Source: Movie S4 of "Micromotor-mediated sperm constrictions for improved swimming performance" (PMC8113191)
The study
The authors capture single bovine sperm cells in 3D-printed, conical polymer microcaps (about 20 µm long, 9 µm wide at the open end, coated on one side with a thin titanium/iron/titanium layer) and test how the cap and a magnetic field affect the flagellar beat and swimming. One cap design has a round cavity (free rotation cap), the other a narrow flattened cavity (locked rotation cap).

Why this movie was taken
It documents the flagellar beat of a captured cell. Single panel, phase contrast, no fluorescent label. The cap looks bright and obscures the sperm head; the flagellum extends from it as a dark line. Filmed in sperm medium (SP-TALP) on a stage at 38 °C. High-speed recording at 500 frames per second, played 20 times slower; the printed clock runs from 0.000 to 0.498 s. No scale bar is seen. Which cap design this is, and whether a magnetic field was on, is not stated.

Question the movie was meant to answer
How does the visible shape of the flagellum change over time, and what can it tell about the orientation of a cell whose head is hidden in the cap?

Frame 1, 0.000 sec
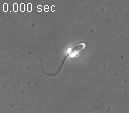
A single bull sperm has its flat, paddle-shaped head seated inside a microcap, leaving the flagellum free to drive both. In mammalian sperm generally, dynein motors slide the axoneme's microtubule doublets against one another, on ATP from midpiece mitochondria and glycolysis in the principal piece. Attachments at the base and along the axoneme turn sliding into bending, and because motors on opposite sides alternate, bends travel toward the tip and push the cell forward. Outer dense fibres stiffen the proximal tail, and the beat is fairly planar, in a plane set by the internal structure and so tied to the flat head. As a free cell rolls, that plane turns with it. The experiment asks whether the flagellum's projected shape can therefore report the orientation of the hidden head: broad bends when the beat plane lies in the image, a straighter or foreshortened line when it is edge-on.

Here the flagellum leaves the cap's open end with a slight bend, then makes one deep, smooth U-shaped bend before curving the other way near the tip. Such wide curvature suggests that much of the bending lies in the image plane. The distal end fades, probably through tapering, defocus or both. One frame cannot show beating or rolling, but this shape fits an actively bent flagellum.

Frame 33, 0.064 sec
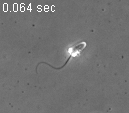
The flagellum is actively beating, and its beat plane appears to turn in and out of the image plane. The deep bend first moves tipward while an opposite bend forms nearer the cap. By about 0.022–0.032 s the tail looks almost straight and much shorter. An axoneme cannot shrink this way, so the missing length is probably bent along the optical axis. The transient dark spot at the apparent tip fits a segment seen nearly end-on.

Broad curves then return, and an opposite bend passes tipward as a new bend forms behind it, leaving the current S-shape. Alternating dynein activity on opposite sides of the axoneme would explain this succession.

The sequence suggests that the cell rolled, and probably the hidden flat head with it, though a twisted, non-planar beat could also contribute. The cap advances only slightly, so whether it rolls too is unclear. Rolling also makes the beat frequency hard to read from these shapes alone.

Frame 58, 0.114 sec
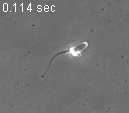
The flagellum passes one bend after another to its tip, then turns edge-on again, which strengthens the rolling interpretation. The distal bend runs off the tip by about 0.080 s, the mid-tail bend takes its place, and an opposite bend grows near the cap, as expected if dynein activity alternates between the two sides of the axoneme.

From about 0.098 s the tail foreshortens. The sharp hook at 0.106 s is probably a smooth bend seen obliquely, since stiff outer dense fibres and the axoneme resist real kinks. The dark spot now at the apparent tip again fits a segment running along the optical axis.

These edge-on views come roughly 0.08 s apart. Because a planar beat looks edge-on twice per turn, a full roll would take about 0.16 s, a tentative estimate from two events. The cap's rim also changes appearance as the cap creeps forward, so it may be tilting or turning, but its own roll remains unproven.

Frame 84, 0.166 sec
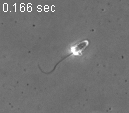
The flagellum's beat swings back into the image plane, so the bend wave can be followed more clearly. After 0.114 s the dark end spot disappears and the tail lengthens into broad curves, as expected if its distal part had pointed along the optical axis. The existing bend runs toward the tip while an opposite bend forms at the cap's mouth by about 0.132 s, deepens, and reaches the distal half by 0.158 s.

Successive opposite bends reach similar distal positions roughly 0.03 s apart, so a full beat probably takes about 0.06 s (near 16 Hz), tentatively, because rolling distorts the projection.

The tail's exit from the cap swings from one side of the mouth to the other and partly back, and the cap's axis tilts slightly, probably because lateral flagellar forces turn it; forward progress is small. By 0.166 s the proximal tail has straightened and thinned, possibly beginning another turn out of plane; the earlier 0.08 s spacing predicts an edge-on view near 0.18–0.19 s.

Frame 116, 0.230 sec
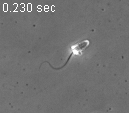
The flagellum turns end-on again, as predicted but slightly early, then sends a new pair of opposite bends tipward. From 0.166 to 0.176 s a short dark segment, probably tilted along the optical axis, moves tipward until the tail is a short straight line with a dark end. A bend then appears by the cap's mouth, travels distally as the tail regains its length, and is followed by an opposite bend near the cap by 0.220 s, giving the present S-shape.

The timing qualifies the rolling interpretation. The broad distal curve disappears within about 10 ms, while a steady 0.16 s roll would turn only some 22° in that time, so the roll is probably uneven, although a beat with its own depth component could also contribute. Free bull sperm are known to roll in rapid, discontinuous turns (PMC8387022), and in the authors' companion movie of a free rolling sperm the tail straightens about as abruptly while the visible head turns edge-on. Abruptness therefore does not count against rolling.

The small projection on the cap's rim stays on the same side, so the cap probably makes no half-turn here. If the cell rolled, its head probably turned inside the cap. Tail shape alone cannot yet fix the head's orientation.

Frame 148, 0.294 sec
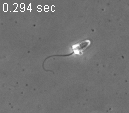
The flagellum sends its bend wave through another out-of-plane phase, and the depth component again seems to travel tipward. The deep bend nears the tip by 0.240 s. At 0.252 s the tail beside the cap blurs, probably leaving focus, while a mid-tail segment darkens as if tilted along the optical axis. By 0.262–0.272 s the tail is nearly straight, and only its end is dark and foreshortened. By 0.284 s it is long again with a deep opposite bend, which moves distally as a new bend forms at the mouth by 0.294 s.

End-on views still recur about every 0.08 s. Depth bends running tipward do not decide between rolling and a three-dimensional beat, because a planar wave seen edge-on would also carry its bends along the optical axis toward the tip. Uneven rolling with some twist in the tail covers both.

The tail's exit crosses the mouth and returns, suggesting the hidden head or neck rocks. The cap itself changes much more slowly: its bright edge has been fading beside the rim projection and now lengthens along the opposite flank, as if the cap were slowly rolling or tilting, while the projection keeps its side. Any turning of the cell once per 0.16 s would therefore have to be turning inside the cap.

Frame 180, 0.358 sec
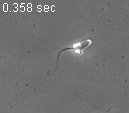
The flagellum completes another bend cycle, and its out-of-plane phase again seems to travel tipward. The bend by the cap deepens by 0.304 s, reaches mid-tail at 0.316 s and the distal half by 0.326 s. By 0.336 s the lateral curve has flattened, and a dark spot beyond mid-tail marks a segment probably tilted along the optical axis, with the tip still extending past it. By 0.348 s the dark segment lies near the end, while an opposite bend forms at the mouth and deepens by 0.358 s.

Out-of-plane views still recur about every 0.08 s, as does the projected bend cycle, but that cycle is uneven. So far the proximal tail crosses quickly one way, in about 25 ms, and takes about 55 ms to return, pausing near-straight whenever the tail is edge-on. A planar beat of about 18 Hz on a cell rolling about six times a second would look like this, one half-beat being hidden in each edge-on pause; a three-dimensional beat at 12–13 Hz could look similar. In mouse sperm rolling is known to keep step with the beat (PMC4354980), so this shared rhythm does not exclude rolling.

The tail's exit moves back toward mid-mouth, probably through rocking of the hidden neck or head, while the rim projection keeps its side. Head orientation therefore remains inferred.

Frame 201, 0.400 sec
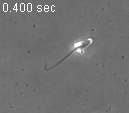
The flagellum carries one bend from cap to tip and starts its opposite, and then its distal part leaves the image plane first. The bend beside the cap at 0.358 s moves outward and dominates the distal half by 0.380 s. The opposite bend then forms behind it and takes over mid-tail by 0.386 s, as alternating dynein activity would produce.

The distal arc fades, and by 0.392 s it has collapsed into a short hook, leaving roughly a quarter to a third of the tail's visible length missing. The proximal tail is long, sharp and nearly straight, so the missing part probably points along the optical axis. A planar beat seen edge-on could look like this, because the strongly curved distal arc is the part that foreshortens. In the companion movie a free sperm shows the same distal hook on a straight tail while its visible head is edge-on. Some twist between the base and end of the tail remains likely, since the end can still curve sideways when the base looks straight.

This distal foreshortening comes only about 0.05 s after the last out-of-plane phase, but the proximal tail straightens later, by about 0.40 s. The tail's exit swings toward the rim projection and back while the cap keeps its side, probably through neck or head rocking.

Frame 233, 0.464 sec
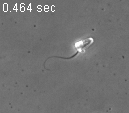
The flagellum sends another out-of-plane bend from mid-tail to tip, then returns to a broad in-plane beat. At 0.410 s a dark mid-tail segment and a tightly curled end suggest that parts of the tail tilt along the optical axis. By 0.422 s the dark segment is distal and the tail beside the cap is fainter. A lateral bend near the mouth at 0.432 s then deepens and reaches the distal half by 0.454 s, while the opposite bend grows at the cap by 0.464 s, as alternating dynein activity would produce.

The dark segment repeats the 0.336–0.348 s sequence about 0.074 s later, so the distal hook at 0.392 s was probably the start of this phase, not a break in the rhythm. This edge-on pause is the longest so far: the proximal tail stays nearly straight for about 35 ms, against about 15–20 ms in earlier cycles. A cell that rolls unevenly could linger at one orientation in this way.

The tail's exit swings away from the rim projection, then back beside it. The projection keeps its side, so the hidden neck or head probably rocks within the cap. If the cell is rolling, it is slipping inside the cap, whose bright edge now lies mostly along the flank opposite the projection after a slow, steady shift.

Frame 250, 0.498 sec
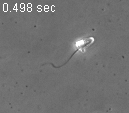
The flagellum carries its bend from the cap to the distal half, then enters another out-of-plane phase as the clip ends. The bend beside the mouth deepens and reaches mid-tail by about 0.476 s, while the older opposite arc fades at the tip. By 0.486 s the distal tail is a tight hook on a nearly straight proximal shaft, and by 0.492 s only a dark end spot remains of it, probably a segment along the optical axis. Length returns by 0.498 s, with a dark segment on a sharp distal bend.

This hook follows the one at 0.392 s by roughly 0.09 s. Over the clip the near-straight pauses fall about 0.079 s apart on average, ranging from 0.07 to 0.09 s. If each marks a planar beat passing edge-on in a one-way roll, the cell turns about six times a second; alternating roll and counter-roll would give the same views.

The rim projection keeps its side while the tail's exit shifts slightly toward mid-mouth. The cap's bright edge, mostly on the projection's side at the start, now lies almost wholly on the opposite flank, which fits a slow roll of less than half a turn. The cap is therefore not turning at the tail's rate. Flagellar shape reveals changing tail orientation and makes a rolling cell likely, but the hidden head's roll remains inferred.

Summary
A bull sperm, its head held in a microcap, drives both bodies with dynein-powered bends travelling from the cap toward the tail tip. Opposite bends follow one another, as expected when dyneins on opposing sides of the axoneme alternate. Broad bends lie in the image plane at 0.000, around 0.064, at 0.294 and at 0.464 s. Between them the tail straightens or shortens in projection, often with a dark end or segment probably aligned with the optical axis: about 0.010–0.032, 0.092–0.114, 0.166–0.182, 0.252–0.272, 0.328–0.348, 0.386–0.424 and 0.484–0.492 s. These pauses come about 0.079 s apart on average, in step with the projected bend cycle (12–13 Hz). Within a cycle the proximal tail crosses quickly one way (about 25 ms) and returns slowly (about 55 ms), pausing when edge-on. A planar beat near 18 Hz on a cell rolling about six times a second fits this, and a three-dimensional beat at 12–13 Hz could too. The authors' companion movie of a free rolling sperm shows the same uneven swing, distal hooks and tipward dark segments while its visible head turns edge-on, so uneven rolling, with some twist in the tail, is the better reading. The cap advances about half its length, roughly 20 µm/s if it is 20 µm long, and changes only slowly: its bright edge shifts from the flank of the rim projection to the opposite one, as in a partial roll.

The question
Partly answered. The flagellum's projection alternates between broad curves (0.000, 0.294 s) and short or straight forms with a dark end (0.032, 0.114, 0.176 s), so its bending leaves and re-enters the image plane. In the free sperm of the companion movie, the head flashes edge-on about every 0.062 s and the tail flattens with it, so tail shape does report head orientation there. By analogy, the hidden head is probably edge-on when the proximal tail is near-straight and face-on when the bends are broad, one full turn taking about 0.16 s if the roll is one-way. The proximal tail is the safer guide, because at 0.392–0.400 s the distal end alone is strongly foreshortened. The hidden head is not seen, and neither the direction of roll nor a roll–counter-roll pattern can be told from this view.

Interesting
1. Depth bending appears to travel tipward (0.166–0.176, 0.252–0.272, 0.336–0.348, 0.410–0.422 s). It could be the bend wave of a planar beat seen edge-on, or a twisted component of the beat; holography of free bull sperm finds depth excursions travelling down the tail (PMC6023239). Moderately sure that it travels, unsure of the cause. Multi-plane high-speed or holographic imaging of free and capped cells would separate beat shape from rolling.

2. The tail appears to turn far faster than the cap. The bright signal on the projection's flank falls about fivefold over 0.5 s while the other flank's doubles, with the projection never changing side, so the cap makes less than half a turn while the tail passes edge-on seven times. If the tail's turning is cell roll, the head slips inside the cap, as a round, free-rotation cavity would allow; the design used here is not stated. Comparing the two cap designs, with a DNA-stained head and a mark on the cap, would test this.

3. The tail's exit shifts across the mouth: away from the rim projection at 0.114 s, beside it at 0.294 s, nearer the middle at 0.400 s, and the cap's axis swings a few degrees with the bend cycle. The head or neck probably rocks, so some flagellar work may move the cell inside the cap. The cap's dark interior also narrows toward 0.498 s, but it changes slowly, with no clear change at each edge-on pause, so this probably belongs to the cap's own slow turn or tilt. Labelling head and midpiece would show how much the head moves.

